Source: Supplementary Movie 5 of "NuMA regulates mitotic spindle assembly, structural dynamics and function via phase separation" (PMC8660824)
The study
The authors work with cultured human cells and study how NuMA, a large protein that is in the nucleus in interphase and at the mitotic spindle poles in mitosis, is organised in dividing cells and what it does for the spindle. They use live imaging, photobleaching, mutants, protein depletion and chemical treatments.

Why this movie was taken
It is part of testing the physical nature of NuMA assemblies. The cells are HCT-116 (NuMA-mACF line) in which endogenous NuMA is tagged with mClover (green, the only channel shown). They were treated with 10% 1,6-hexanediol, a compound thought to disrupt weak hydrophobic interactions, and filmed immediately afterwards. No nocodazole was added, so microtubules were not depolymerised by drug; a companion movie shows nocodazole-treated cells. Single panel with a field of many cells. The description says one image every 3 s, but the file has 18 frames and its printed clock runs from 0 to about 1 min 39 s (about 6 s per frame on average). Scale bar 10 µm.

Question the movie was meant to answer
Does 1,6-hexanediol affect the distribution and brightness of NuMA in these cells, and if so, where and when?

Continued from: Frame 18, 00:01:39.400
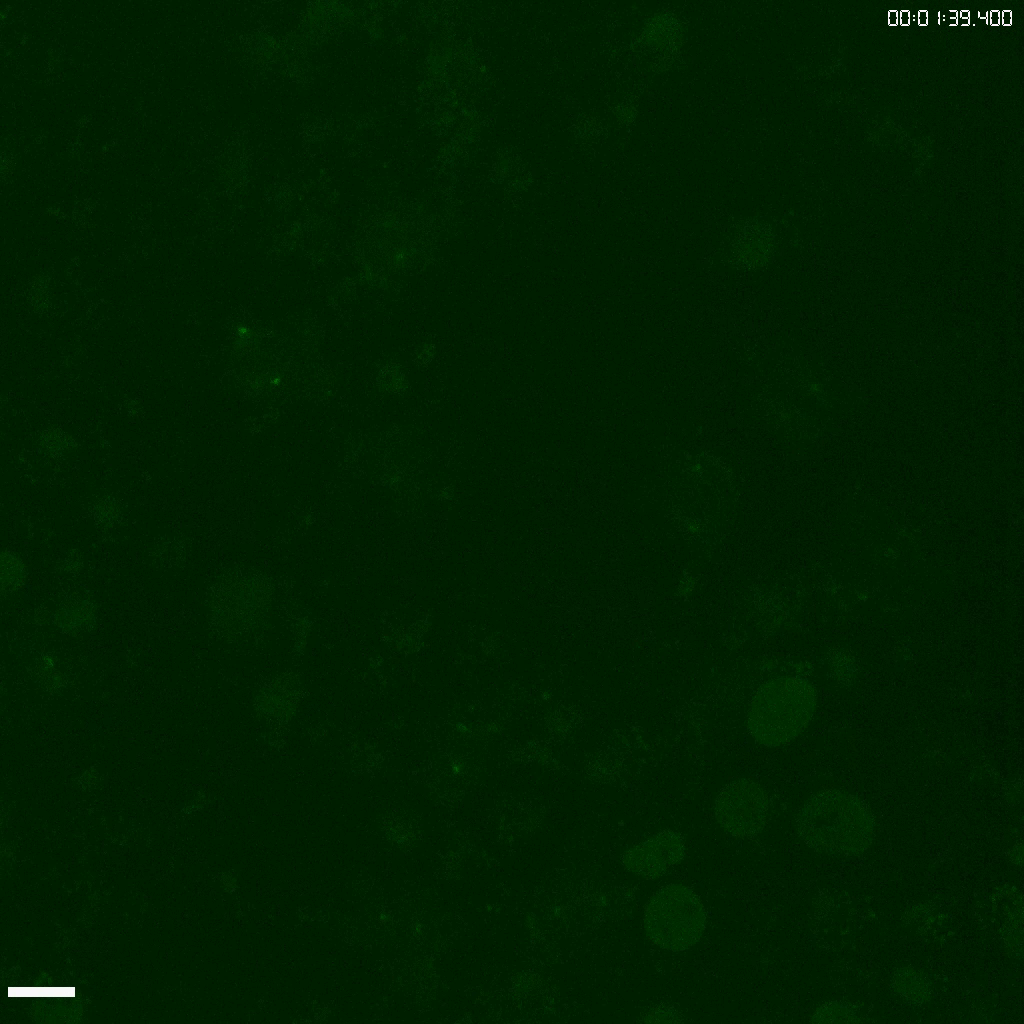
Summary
NuMA is stored in the nucleus in interphase; work in other cells shows that in mitosis it gathers at microtubule minus ends, recruits dynein and focuses spindle poles (PMC5706958). At time zero about ten mitotic cells hold mClover-NuMA in polar caps, mostly paired about 6 to 8 µm apart, while interphase nuclei hold it diffusely. Under 10% hexanediol, the caps keep their shape through 35 s, and most fade by only about 15%, less than the nuclei, as expected from bleaching. Dimming becomes noticeable at 41 s, and by 58 s most poles have lost about two-thirds of what remained, leaving small foci without arms. This lag may reflect drug entry or gradual weakening of the spindle. After about 70 s the foci fade only about as fast as the nuclei; a few remain at 1 min 39 s, clearest in the upper-left cell. The mitotic cytoplasm brightens at 41 s, but so does the folded interphase nucleus, so this is not evidence of release, and the haze later fades. Interphase nuclei keep diffuse NuMA but dim steadily to about half, mostly through bleaching. The optical section shifts from about 41 s, hiding and later revealing nuclei and exaggerating some losses.

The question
Partly answered. Hexanediol treatment is followed by a strong loss of NuMA from mitotic spindle poles, mainly between 35 and 70 s. Comparing 35, 58 and 99 s shows this best: from 35 to 99 s most poles lose about 80 to 90%, while the two brightest nuclei lose about 25 to 35%, so bleaching alone is unlikely. Focus drift affects the size of the loss. In the companion movie of nocodazole-treated cells, most scattered NuMA foci also fade within about 30 s of hexanediol and small remnants persist in some cells, so the loss does not seem to need an intact spindle. This is not a clean separation: other work found NuMA foci at lower nocodazole doses but none when microtubules were fully depolymerised (PMC12669695), so residual microtubules may matter. Another companion movie, at half the dose and with a tubulin dye, shows a spindle persisting for minutes, but that dye can stabilise microtubules. Here microtubules are unlabelled, there is no untreated control, and released NuMA does not accumulate. The result fits weak hydrophobic contacts, but does not prove them.

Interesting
First, compact foci outlast the crescents and arms, and after 70 s they fade about like the nuclei. They could be a tightly held, perhaps centrosome-associated fraction. The persistence is fairly certain, its identity a guess. Imaging NuMA with tubulin and pericentrin in z-stacks, plus photobleaching of the foci, would test it.

Second, most measured pole pairs lie about 0.3 to 1.7 µm farther apart at 58 s than at 35 s, then three spindles in the lower field shorten late: from about 9.5 to 6 µm, 7 to 5.5 µm and 8 to 7 µm. Other pairs stay 8 to 9 µm apart. Spindles may lengthen as arms are lost or cells flatten, then weaken individually; loss of the inner arms could mimic the first change and tilting the second. Confidence is moderate for the movements, low for the cause. Three-dimensional tracking with labelled tubulin and centrosomes would decide.

Third, the folded interphase nucleus becomes a smooth oval by about 70 to 76 s, and the round nucleus becomes smoother. Nuclear swelling or a shift in section could explain this; hexanediol is known to immobilise and hyper-condense chromatin in living human cells (PMC7898662), so the nuclei may not be untouched controls. The shape change is clear, its cause uncertain because of focus drift. Volume imaging with lamin and chromatin markers, with osmotic controls, would test it.

